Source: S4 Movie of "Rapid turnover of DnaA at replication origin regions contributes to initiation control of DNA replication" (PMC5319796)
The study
The authors use photobleaching recovery and single-molecule tracking in live bacteria (Bacillus subtilis and Escherichia coli) to study how the replication initiator protein DnaA moves and binds in the cell, and how its regulators affect this.

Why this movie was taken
It is a control for the tracking setup. Instead of DnaA, it films mNeonGreen, a fluorescent protein not fused to DnaA, expressed from an inducible promoter. The main text, methods and strain list say the cells are E. coli; the movie caption says B. subtilis, so the species is not certain. Single channel in greyscale: bright pixels are mNeonGreen fluorescence over camera noise. One panel; the yellow line is not explained in the caption but appears to be the cell outline. Frames are 4 ms apart (continuous stream, 4 ms exposure), 23 frames, played slowed down at 10 frames/s. No clock or scale bar is printed; the methods give a camera pixel of 100 nm.

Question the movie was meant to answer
Where in the cell does the mNeonGreen signal appear from frame to frame, how does it move, and can this setup follow it?

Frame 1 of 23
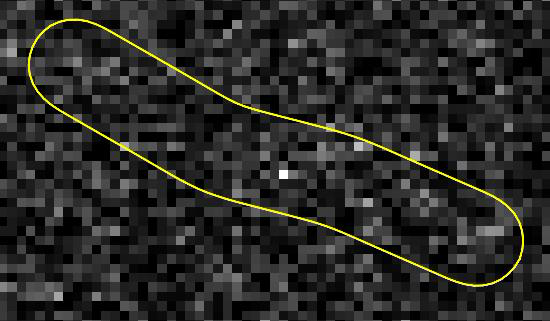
The system is a single live rod-shaped bacterium, about 6 µm long and 1 µm wide by the 100 nm camera pixel, whose cytoplasm contains mNeonGreen with no DnaA attached. DnaA binds ATP and recognises DnaA boxes on the chromosome, including those at the replication origin, so its movement should mix free diffusion with pauses on DNA. mNeonGreen is a small barrel of roughly 27 kDa with no known bacterial target, so it should only diffuse, setting the fast limit against which DnaA can be judged. In other work, free GFP-type proteins in bacterial cytoplasm diffuse at several µm²/s; at that rate a molecule would move roughly 0.3 µm, or three pixels, during one 4 ms exposure, smearing its few photons.

At this moment no molecule can be confidently placed in the cell. The signal inside the outline looks much like the noise outside it, with no bright cytoplasmic pool, which suggests that few mNeonGreen molecules are emitting, probably because most are bleached or dark. The brightest point, near mid-cell, fills one pixel, whereas even a still molecule's image should spread over two or three, so it is more likely camera noise than a bound protein.

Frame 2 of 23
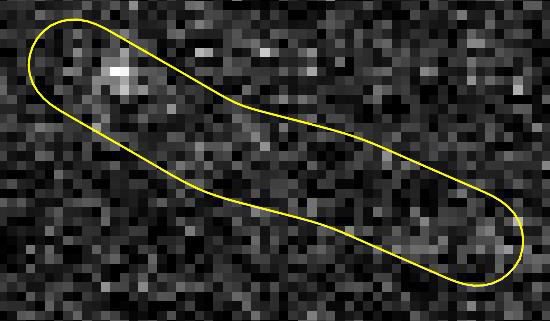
An mNeonGreen molecule has probably become visible in the cytoplasm, a little under 1 µm from one pole. A compact patch with a bright core now stands out there far above anything outside the cell, and unlike the lone bright point near mid-cell, which has gone as camera noise would, it is spread as an optical image should be. Its half-height width is about 0.3 µm, no broader than the image of an immobile DnaA in the same study, filmed with longer exposures. The width therefore does not show that the protein moved during these 4 ms, nor does it exclude modest movement.

Only faint signal lay here one frame earlier, so the molecule probably switched back from a dark state or drifted into focus; new synthesis and chromophore maturation take minutes, far too slow. With no known target near the pole, its position is probably chance. One sighting gives no step length, and cannot exclude two molecules overlapping.

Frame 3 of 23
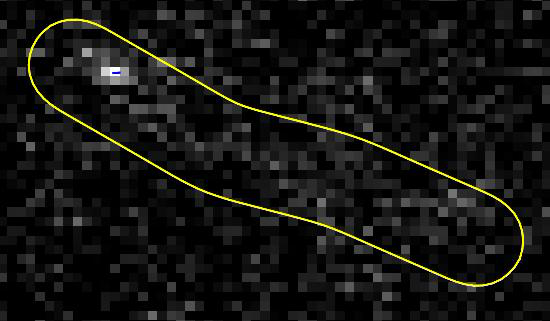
The mNeonGreen molecule seen one frame ago probably stays in the same pocket of cytoplasm for another 4 ms, which strengthens the case for a real fluorophore over noise. Its compact spot persists, and a short line, probably the tracking software's link between the two positions, puts the step at 0.07–0.1 µm, toward the nearby pole.

For free diffusion at about 5 µm²/s, a typical step seen in two dimensions would be nearly 0.3 µm, but steps this short should still occur roughly one time in ten. Motion along the viewing axis is also hidden. The spot is sharp enough to place within about 0.02 µm, so the step is probably real but small; it does not show binding, and its direction is probably chance.

A second mNeonGreen molecule is probably emitting near the opposite pole, where a dim, broad patch exceeds anything outside the cell. At more than 3.5 µm away, it cannot be the first.

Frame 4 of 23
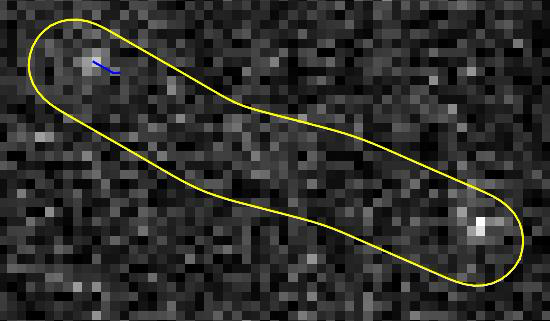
The mNeonGreen molecule is now probably moving as a free protein should. Its spot lies about 0.25 µm nearer the adjacent pole, close to the 0.3 µm step expected at 5 µm²/s, so the previous short step looks like ordinary random variation rather than a pause. Two poleward steps in a row are too few to suggest directed transport. The spot is weaker against the noise but still compact, so partial darkening or loss of focus is likelier than smearing by a fast move. One caution is that it now lies near the faint poleward signal of the last frame, so the link could join two molecules.

The second mNeonGreen molecule, near the opposite pole, now shows a compact bright core with dimmer neighbours, clearly above the noise. It lies about 0.35 µm from the dim patch seen there 4 ms ago, a step that suits free diffusion, so one molecule coming into better focus would explain both. No track follows it.

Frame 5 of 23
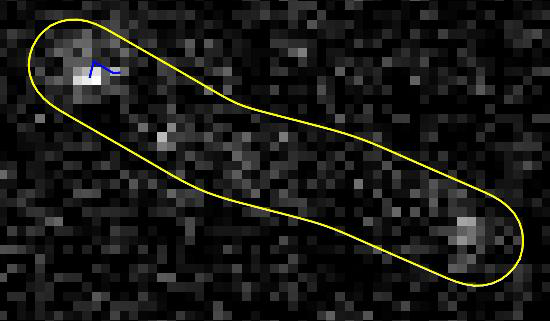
The tracked mNeonGreen molecule changes direction, as random diffusion should allow. After two poleward steps, the track turns and runs mostly across the cell's short axis for just under 0.2 µm, which weakens any case for directed transport. The three steps so far give a rough apparent coefficient near 2 µm²/s, too few to distinguish slower diffusion from chance or to suggest binding. Motion blur or losing the longest jumps would lower this value. The brighter core probably means the molecule is better focused, though the haze toward the pole leaves room for a second emitter.

Near the opposite pole, the second mNeonGreen molecule persists for a third frame, about 0.1 µm closer to mid-cell and far above the noise. A third emitter appears in the cytoplasm between the tracked pole and mid-cell, about 1.1 µm from the tracked spot, too far for either known molecule to have reached in 4 ms. Several mNeonGreen molecules are therefore fluorescing at once, yet only one is tracked.

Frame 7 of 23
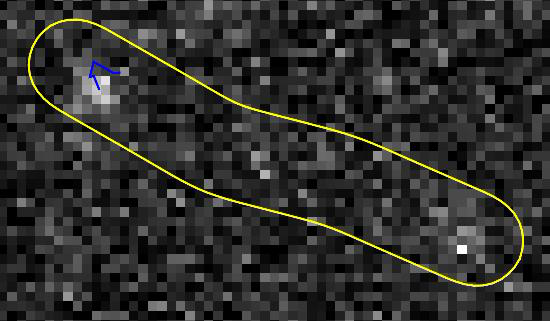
The tracked mNeonGreen molecule keeps wandering in the cytoplasm near the pole. It first moves only about 0.04 µm, little more than localisation error, then about 0.15 µm across the cell's short axis and slightly back toward mid-cell. After that near-halt and renewed step, one short step is poor evidence of binding. Five steps give an apparent coefficient near 1.4 µm²/s, or about 2 after allowing for averaging of position over the exposure. That is below my 5 µm²/s benchmark, but the narrow cell, the loss of fast, blurred molecules and the few steps could account for the difference.

The emitter between this pole and mid-cell shows a fainter patch at 4 ms, about 0.5 µm nearer mid-cell, then disappears. One fast mNeonGreen could make that jump, though it is long for 5 µm²/s; two molecules could too.

Near the opposite pole, signal weakens at 4 ms and strengthens again at 8 ms, shifting by about 0.4 µm. Even setting aside its brightest point, which could be camera noise, the surrounding patch exceeds anything outside the cell, so an mNeonGreen is probably still there.

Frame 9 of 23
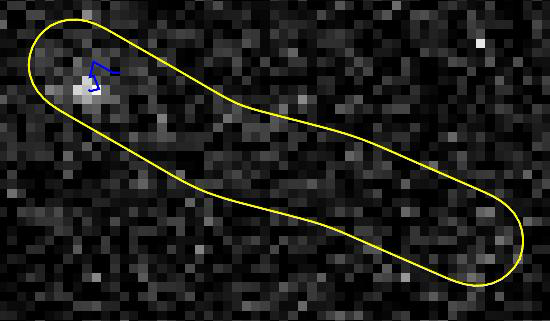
The tracked mNeonGreen molecule slows over these 8 ms without leaving the polar cytoplasm. It first moves about 0.1 µm toward the near pole, then by no more than 0.05 µm, and its spot tightens and brightens, as expected from better focus or less movement. Seven steps now give roughly 1 µm²/s, about 1.6 after allowing for exposure averaging. A molecule diffusing at 5 µm²/s would give seven steps this short only about one time in a hundred, so chance alone is a weak explanation. Slower diffusion in the crowded polar cytoplasm, tracking that favours slow molecules, or brief nonspecific sticking could contribute. In E. coli, proteins do diffuse more slowly at the poles, at about 0.7 of the mid-cell rate (PMC9374337), but that reduction is too small to explain all of this.

Near the opposite pole, a dim patch lies about 0.4 µm from the earlier signal, still above the noise, then nearly disappears. A diffusing mNeonGreen leaving focus or darkening would do this. A lone bright point outside the cell is camera noise.

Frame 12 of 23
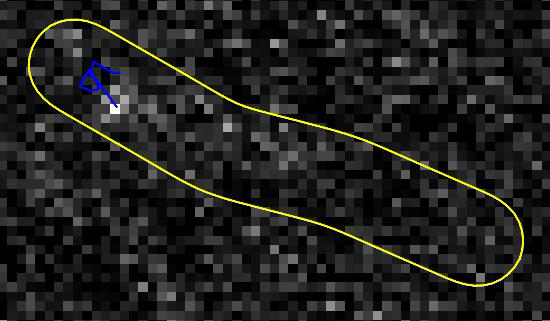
The tracked mNeonGreen signal breaks out of its slow spell. It moves about 0.1 µm toward the near pole, then 0.2 µm across the cell's short axis, then almost 0.5 µm mostly toward mid-cell, all within 12 ms. The last jump is rare at 5 µm²/s, at one or two in a hundred steps, and very unlikely at the 1 µm²/s inferred from seven steps. Ten steps now give about 2.4 µm²/s, or roughly 3.6 after allowing for exposure averaging.

That jump supplies more than half the estimate and rests on a single frame, so the link matters. The compact spot leaves its old position as another appears, which favours one molecule that cannot be firmly attached. One molecule darkening as another lights up would look the same, and the other emitters already seen in this cell make that plausible.

Near the opposite pole, a broad patch returns at 4 ms, well above the noise, close to where an emitter was seen 20 ms earlier, then disappears. It is probably an mNeonGreen blinking or moving through focus, and again no track follows it.

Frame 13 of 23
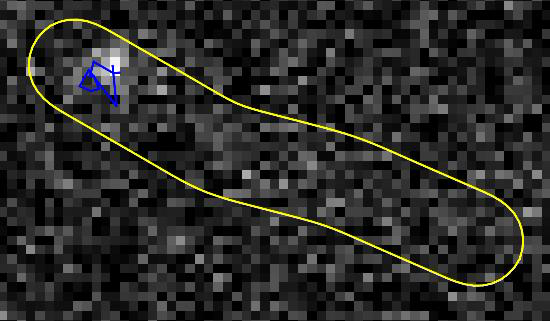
The tracked mNeonGreen signal jumps back. It covers about 0.4 µm in 4 ms, mostly across the cell's short axis and partly toward the near pole, and its old position falls to near noise. It ends only about 0.1 µm from where its track began 44 ms earlier. The two long jumps thus form a single out-and-back excursion that depends on one frame. A random walker can do this, but so would a track that switched for one frame to another molecule.

Eleven steps now give about 3.1 µm²/s, or roughly 4.7 after allowing for exposure averaging. That approaches my benchmark, but without the excursion the other steps give only about 1 µm²/s, so the agreement is fragile and the early slow spell is not explained away.

The patch has faint signal trailing toward the old position, as movement during the exposure could produce. No other emitter in the cell stands out from noise.

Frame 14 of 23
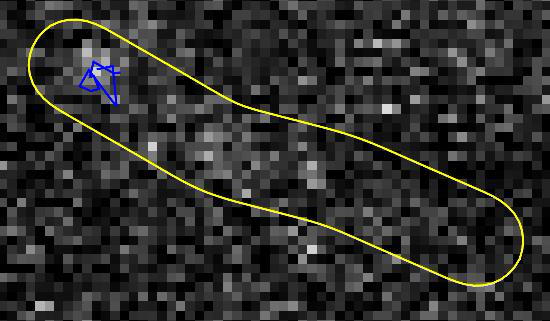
The tracked mNeonGreen molecule probably still diffuses in the polar cytoplasm, but its position is now less certain. The track adds about 0.16 µm, mostly toward the near pole, while the bright patch breaks into a broader, dimmer, ragged one. Movement during the exposure, defocus, or darkening partway through it could each explain this. Twelve steps give about 3 µm²/s, or roughly 4.5 after allowing for exposure averaging, but most of that comes from the out-and-back excursion, so a freely diffusing protein is allowed rather than shown.

Another mNeonGreen molecule may be passing between that pole and mid-cell, where faint, broad signal rises slightly above anything outside the cell. At about 1.5 µm from the tracked molecule's last position, it is too far for that molecule to have diffused in 4 ms. The spread suits a fast or defocused emitter better than an attached one, and no track follows it.

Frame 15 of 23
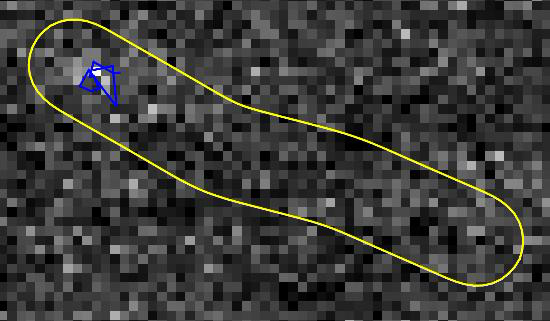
The tracked mNeonGreen molecule has probably not bleached, although its signal is now the weakest against the noise since tracking began. A bright point with scattered dimmer neighbours remains in the same polar cytoplasm, as partial darkening, defocus or movement during the exposure could produce. If this is one molecule, it has been followed for about 52 ms. No clear new track segment can be made out, and the signal lies within about 0.1 µm of the last position. Counting that as a short step gives roughly 2.8 µm²/s over thirteen steps, or about 4.2 after allowing for exposure averaging. One short step does not indicate binding, and the average still rests mainly on the two long jumps.

The broad signal between this pole and mid-cell has gone. A fast mNeonGreen could have left focus or darkened, and a faint patch seen in only one frame cannot settle which.

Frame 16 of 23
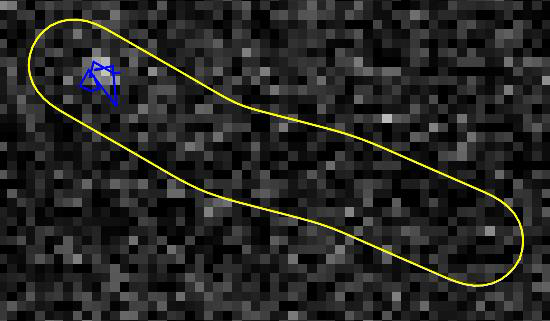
The tracked mNeonGreen molecule remains fluorescent in the same polar cytoplasm, now about 56 ms after it was first seen. Its signal gathers into a compact patch about 0.3 µm across, centred 0.1–0.15 µm from the last position, toward mid-cell. Total brightness is about the same as 4 ms ago, but the patch is tighter and stands out better, so the recent weakness was not the start of bleaching. Better focus or less movement during this exposure would explain the change. Any new track segment is hard to separate from older ones, so the step is approximate.

Counting it gives about 2.7 µm²/s over fourteen steps, or roughly 4 after allowing for exposure averaging. Another short step does not show binding, because diffusion itself produces many.

No second mNeonGreen molecule can be identified: the rest of the cell has only scattered noise, no stronger than outside it.

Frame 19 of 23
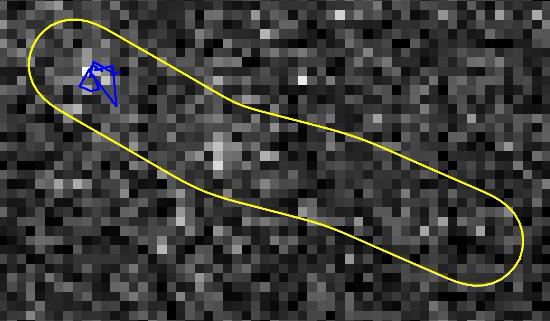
The tracked mNeonGreen molecule probably remains in the polar cytoplasm and enters a second slow spell. Its signal strengthens, tightens into a bright core, then stands out less; over these 12 ms it shifts only 0.1–0.2 µm, mostly toward the near pole. With rough positions, seventeen steps give about 2.3 µm²/s, roughly 3.4 after allowing for exposure averaging, but about 1 (uncorrected) without the two long jumps. Brief nonspecific sticking, slower polar diffusion or mislinked jumps are all possible.

Another dim patch appears at 8 ms beside the polar long wall, about 0.5 µm from the tracked spot, and faint signal is still there at 12 ms. It is probably a second emitter within the polar cytoplasm, close enough to be confused with the first.

Between this pole and mid-cell, faint, broad signal lasts two frames, then a brighter, elongated patch, clearly above the noise, appears about 0.4–0.5 µm closer to the tracked molecule but still some 1.7 µm away. One fast mNeonGreen could make that jump, though rarely at 5 µm²/s; separate emitters could too, and no track links them.

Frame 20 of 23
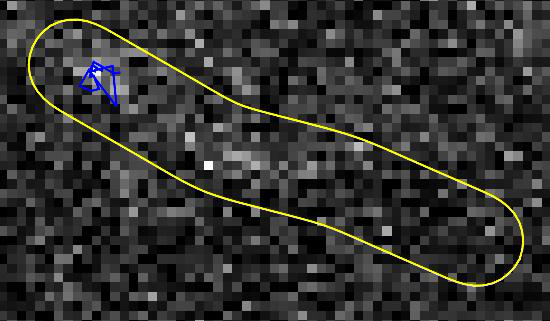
The mNeonGreen molecule between the tracked one and mid-cell is now better supported, because its signal persists and shifts by a distance that suits free diffusion. The elongated patch of 4 ms ago gives way to a dimmer, broader one centred 0.2–0.3 µm away, toward mid-cell, against the typical 0.3 µm expected at 5 µm²/s. The spread suits movement during the exposure or defocus. The brightest point nearby stands alone with dark neighbours, so it is probably camera noise rather than the molecule. No track follows this signal, perhaps because it is too faint and ragged for the software to accept, which would bias tracking toward slower, sharper molecules.

The tracked mNeonGreen molecule stays about as dim as 4 ms ago but spreads more broadly in the same polar cytoplasm, about 72 ms after first being seen. Movement, defocus or an overlapping emitter could explain this, and nothing yet shows its loss. No new segment is clear, so this frame adds little to its diffusion estimate.

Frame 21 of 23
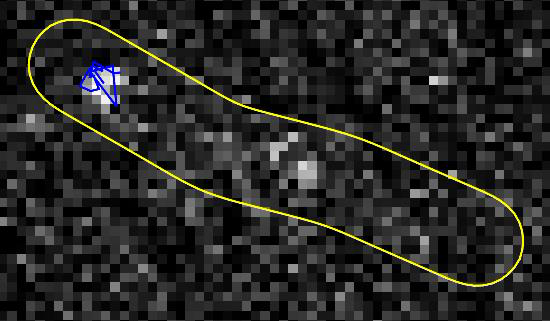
The tracked mNeonGreen molecule has probably not bleached: after two dim frames its signal becomes one of its strongest, so the dimming was reversible, as blinking or defocus would be. A new segment takes it almost 0.2 µm, mostly toward mid-cell, ending the second slow spell and weakening the case for sticking. The broad, uneven patch suits movement during the exposure, though a second overlapping emitter could also brighten it. Nineteen steps give about 2.2 µm²/s, or roughly 3.2 after allowing for exposure averaging.

Another mNeonGreen molecule is probably emitting at mid-cell, where a compact patch stands clearly above anything outside the cell. It lies 0.6–0.7 µm from the emitter seen between the tracked pole and mid-cell 4 ms ago. That would be a very unlikely jump at 5 µm²/s, but not exceptional at the 11 µm²/s measured in E. coli for a free fluorescent protein of similar size (PMC9374337), so it may be the same molecule or a different one. A smaller patch 0.4 µm away may be noise.

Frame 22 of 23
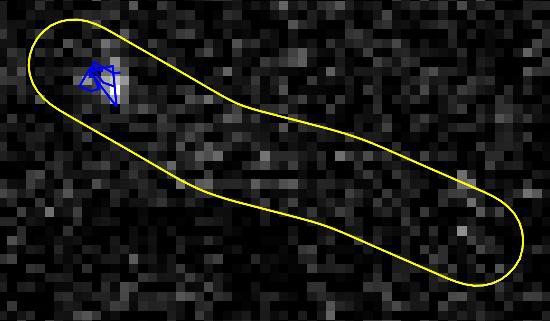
The tracked mNeonGreen molecule keeps diffusing, with a second step in a row toward mid-cell. A new segment of 0.1–0.13 µm ends near the mid-cell edge of the area already explored, about 80 ms after first sighting. Its patch remains bright and is drawn out across the cell's short axis, as movement during the exposure could produce; an overlapping emitter is still possible. Two renewed steps further weaken the case for sticking, though two alike do not show directed motion. Twenty steps give about 2.1 µm²/s, or roughly 3.1 after allowing for exposure averaging. The steps alone therefore allow a fairly mobile protein, but the molecule has stayed within about half a micrometre throughout, less than such mobility should produce.

The mid-cell signal does not persist. It falls to scattered dim points, more than the overall display darkening would explain, as expected if its mNeonGreen moved fast, left focus or went dark. A faint patch toward the far pole barely exceeds the noise.

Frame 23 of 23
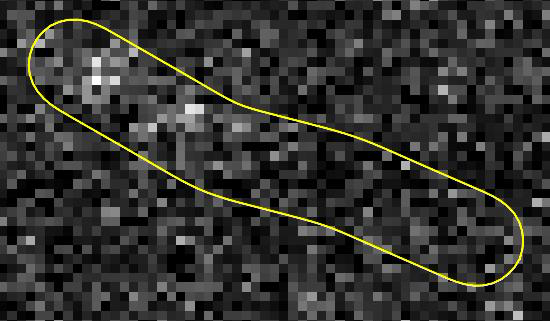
The mNeonGreen signal in the polar cytoplasm outlasts its track. No line is drawn in this last frame, but a broad, ragged patch remains 0.15–0.2 µm nearer the pole, no weaker than in some frames that were tracked. The track's end is therefore not evidence of bleaching. Another mNeonGreen molecule is probably emitting between this pole and mid-cell, where a bright patch stands well above the noise; the tracked molecule would need a jump of about 1 µm to reach it.

The whole track spans only about 0.45 µm along the cell and 0.35 µm across it, and mean displacement stops growing after about 12 ms. A single molecule diffusing at 3.6 µm²/s or more in a cell this size would stay within that length for 80 ms in at most about 2% of cases. Positions are good to a few hundredths of a micrometre, so localisation error does not create this motion. Slower, locally confined diffusion or successive emitters fit better. In other work mNeonGreen stayed lit for only about 10 ms on average (PMC6031688), under different illumination, which makes an 80 ms single emitter less certain. This track alone cannot set the free-diffusion limit.

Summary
A single rod-shaped bacterium holds free mNeonGreen, which has no known bacterial target, so thermal diffusion in crowded cytoplasm should be its only motion. DnaA adds DNA binding, so this protein should provide the fast comparison. At 0 ms no emitter stands out, probably because most molecules are dark or bleached. At 4 ms one molecule probably becomes visible near a pole, and software links signal there until about 84 ms. It makes short, turning steps until about 40 ms, jumps 0.4–0.5 µm out and back at 44 and 48 ms, makes mostly short steps again until 76 ms, then two steps toward mid-cell. At 88 ms the line is gone but signal remains, so bleaching is not shown. Other molecules emit near the opposite pole (on and off from 8 to 36 ms) and between the tracked region and mid-cell (16–20, probably 52, 64–80 and 88 ms), but none was tracked. The outline did not change, as expected over 88 ms.

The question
Partly answered. mNeonGreen signal recurs mainly in the cytoplasm near one pole, with weaker, brief signals near the other pole (frames 3–8 and 10), between the tracked pole and mid-cell (frames 5–6, 14, 17–20, 23) and at mid-cell (frame 21). It moves irregularly, with no sustained direction; the only long jumps, in frames 12 and 13, are one out-and-back excursion resting on a single frame. The setup can link signal for about 80 ms and place it within a few hundredths of a micrometre, but possible mislinks and untracked faint spots limit it. Twenty steps give 2.1–2.4 µm²/s (3.1–3.6 corrected for exposure averaging), or about 1 without the excursion, yet the track covers only 0.45 by 0.35 µm. For comparison, GFP in E. coli is reported at 3–14 µm²/s (PMC3182251). The track clearly moves more than an immobile DnaA filmed in the same study, but it neither establishes free diffusion nor shows binding.

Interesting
1. The tracked signal stays near one pole, covering less cytoplasm than its apparent coefficient predicts; a single molecule at 3.6 µm²/s or more would do so in at most about 2% of cases. Polar crowding may contribute, since E. coli proteins diffuse more slowly at the poles (PMC9374337), but only by about 30%. Nonspecific sticking, a track chosen for being slow, or successive emitters could add to it. A nucleoid boundary is less likely, because so small a protein normally enters the nucleoid. Confidence in any one cause is low from one track. Many unselected tracks with a nucleoid stain would test it.

2. The 80 ms of emission may not be one molecule. mNeonGreen's mean bright time was about 10 ms under other illumination (PMC6031688), and a dim extra patch lit up within about 0.5 µm of the tracked spot at 68 ms. Successive emitters in the same pocket, or a one-frame switch to another molecule in frame 12, could explain both the persistence and the excursion. Confidence is low to moderate. Sparser activation, bleaching-step analysis and shorter stroboscopic exposures would separate these.

3. Several emitters clearly above noise go untracked while a sharper one is followed. Some shift by 0.3–0.6 µm between frames, as faster molecules would if the sightings belong together. The fastest molecules may be missed, making the free protein seem slower and narrowing its contrast with DnaA. I am fairly confident that untracked molecules are present, less so that they are faster. Simulated movies with known diffusion, and cells without mNeonGreen, would test both.

